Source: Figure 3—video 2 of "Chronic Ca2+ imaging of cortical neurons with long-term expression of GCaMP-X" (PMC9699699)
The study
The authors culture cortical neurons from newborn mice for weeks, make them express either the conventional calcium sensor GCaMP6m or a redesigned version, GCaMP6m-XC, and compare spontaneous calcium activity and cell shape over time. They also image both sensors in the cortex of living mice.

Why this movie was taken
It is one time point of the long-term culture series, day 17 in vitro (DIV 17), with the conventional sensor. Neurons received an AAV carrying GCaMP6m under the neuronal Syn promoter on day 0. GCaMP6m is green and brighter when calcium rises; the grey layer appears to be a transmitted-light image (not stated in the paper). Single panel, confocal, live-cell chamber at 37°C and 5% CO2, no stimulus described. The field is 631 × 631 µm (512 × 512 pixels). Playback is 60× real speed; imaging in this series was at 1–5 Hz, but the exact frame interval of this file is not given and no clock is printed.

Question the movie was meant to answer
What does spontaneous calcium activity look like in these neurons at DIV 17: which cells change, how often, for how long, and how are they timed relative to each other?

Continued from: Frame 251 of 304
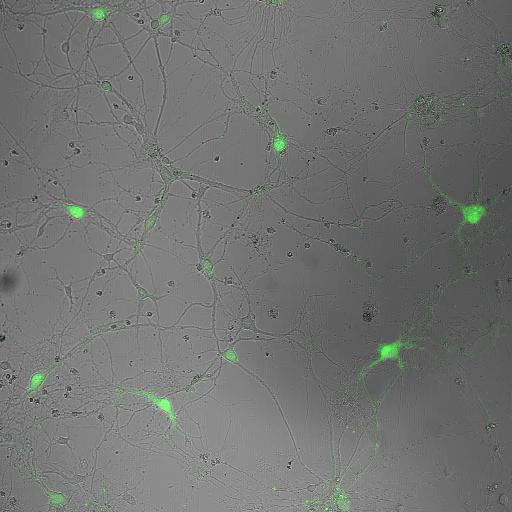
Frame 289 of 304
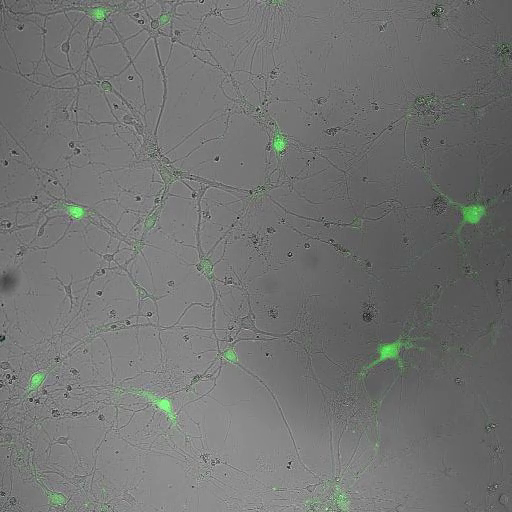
The network settles back to rest: over these 38 frames (about 8-38 seconds at 1-5 Hz), no soma or dendrite shows a calcium rise beyond flicker. The last traces of the burst clear first. The right-edge neuron's round domain fades into its surroundings by about frame 270, and the left-of-tract and lower-left neurons also finish their decline by about frames 260-270. Nuclear and cytoplasmic calcium have then probably equilibrated. The right-edge level repeats the plateau seen before its earlier events, suggesting that pumps and exchangers restored its balance. The faint tract cells hold steady, which argues against strong bleaching.

The upper-central and elongated lower neurons still have a bright, rounded core. That core looks the same as in the quiet interval before the burst, so it is a standing feature of these cells and not leftover calcium. Sensor enriched in the nucleus, or simply a thicker cell center, fits better. Nuclear enrichment would match known GCaMP accumulation in cultured cortical neurons (PMC5904127), but without a nuclear marker it remains a guess. In the elongated cell the core is at the display ceiling throughout, so it could not show a change.

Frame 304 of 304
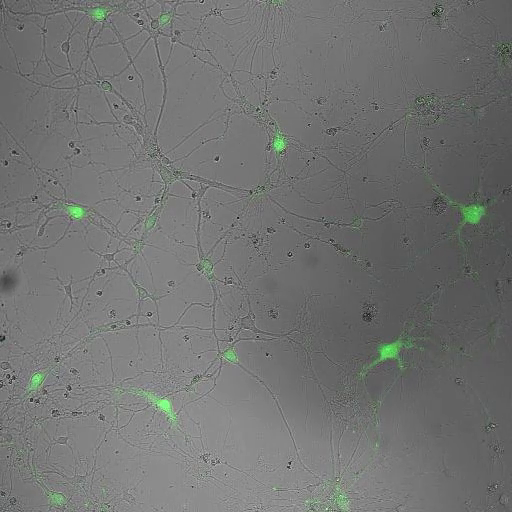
The network ends the recording at rest: no soma or dendrite shows a calcium rise above flicker, and the faint tract cells, the elongated lower neuron and the two large right-hand neurons all hold their levels. The slowest somata finished clearing near frame 270, so all of them have been at rest for about 34 frames (7-34 seconds at 1-5 Hz), and calcium entry and removal are probably balanced again.

The left-of-tract neuron keeps a bright core as steadily as the upper-central and elongated lower cells, close to its level before the burst, so nuclear sensor enrichment or a thicker cell center explains it better than delayed clearance.

Over the whole movie, activity at this age is sparse: one complete shared burst, recruiting cells over several frames and clearing fastest in thin dendrites, the tail of a probable earlier one, and between them a few small events that recruited one to several cells (near frames 28, 124, 168 and 177). The network can thus ignite partly without igniting fully. One complete burst cannot define a rhythm, and without a GCaMP6m-XC comparison at the same age this pattern cannot be attributed to sensor damage.

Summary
Cultured cortical neurons excite one another through synapses. Spikes probably open calcium channels, with NMDA receptors adding entry; pumps and exchangers then clear the calcium. At 1-5 Hz, the 304 frames would span about 1-5 minutes. Playback at 60× would need 300 frames per second at 5 Hz, so the slow end is likelier if no frames were dropped.

The movie opens with six or seven somata dimming together from a probable earlier shared burst (frames 1-39). Small events follow: the lower-central bright cell near frame 28; the looped-neurite, smaller upper-left, right-edge and larger upper-left neurons in sequence at 123-126; a partial burst of at least four cells at 168-171; and the larger upper-left neuron, with its neighbour, near 177.

A full shared burst begins in the central tract at frames 195-196. The large right-hand neurons join at 197-198, other strongly expressing cells at 197-200, two small cells at the right margin at 200-201, and the left-of-tract neuron fires at 203. Faint cells and fine processes clear first, from about frame 201-204, thick dendrites by about 214-222, somatic cytoplasm by about 250 and somatic cores by about 270. The network then rests to frame 304.

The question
The movie answers partly. Most visible sensor-expressing neurons join one shared burst, loosely timed, with onsets spread over about nine frames (195-203). At half height, responses last about 3-13 frames in most faint cells, 7-11 in dendrites and 29-41 in the strongly expressing somata, where clipping lengthens the value. Smaller events involve one to several cells.

Frequency stays unresolved: one complete burst and one presumed tail cannot define a rhythm, although the matching decays place those two about 230-235 frames apart. Seconds are uncertain at least fivefold, saturation hides somatic peaks, and weak spikes may be missed. In the companion GCaMP6m-XC recording, neurons fire about 19 shared bursts in 310 frames, but at DIV 28 and with an unstated frame interval, so the contrast cannot show whether the sensor altered activity here.

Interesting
1. Brighter neurons stay raised longer than faint ones in the shared burst, a strong trend across 20 cells. They do not reliably respond later: the first cells are faint, but so are the late ones at the right margin. Sensor may buffer calcium, clipping may exaggerate the length, or these cells may differ in type or input. Relate resting brightness to duration at lower gain, with simultaneous electrical recording and age-matched GCaMP6m-XC.

2. The network can ignite partly. Cells active at 168-171 (the small neuron above the lower-central cell, the uppermost tract cell, the lower-right neuron) also join early in the full burst. They may belong to a group that sometimes triggers the rest. Confidence is high for the co-activity, low for the role. Record longer, then stimulate single members, or reduce inhibition.

3. A bright somatic core lags the cytoplasm by some 20 frames in the right-edge neuron, but is a permanent feature in the upper-central, elongated lower and left-of-tract neurons, present before and after the burst. This suggests slow nuclear clearance in the first, and nuclear sensor enrichment or thicker centers in the others. Confidence is moderate for the first and low for the second. Add a nuclear dye, take optical sections and stain for the sensor.

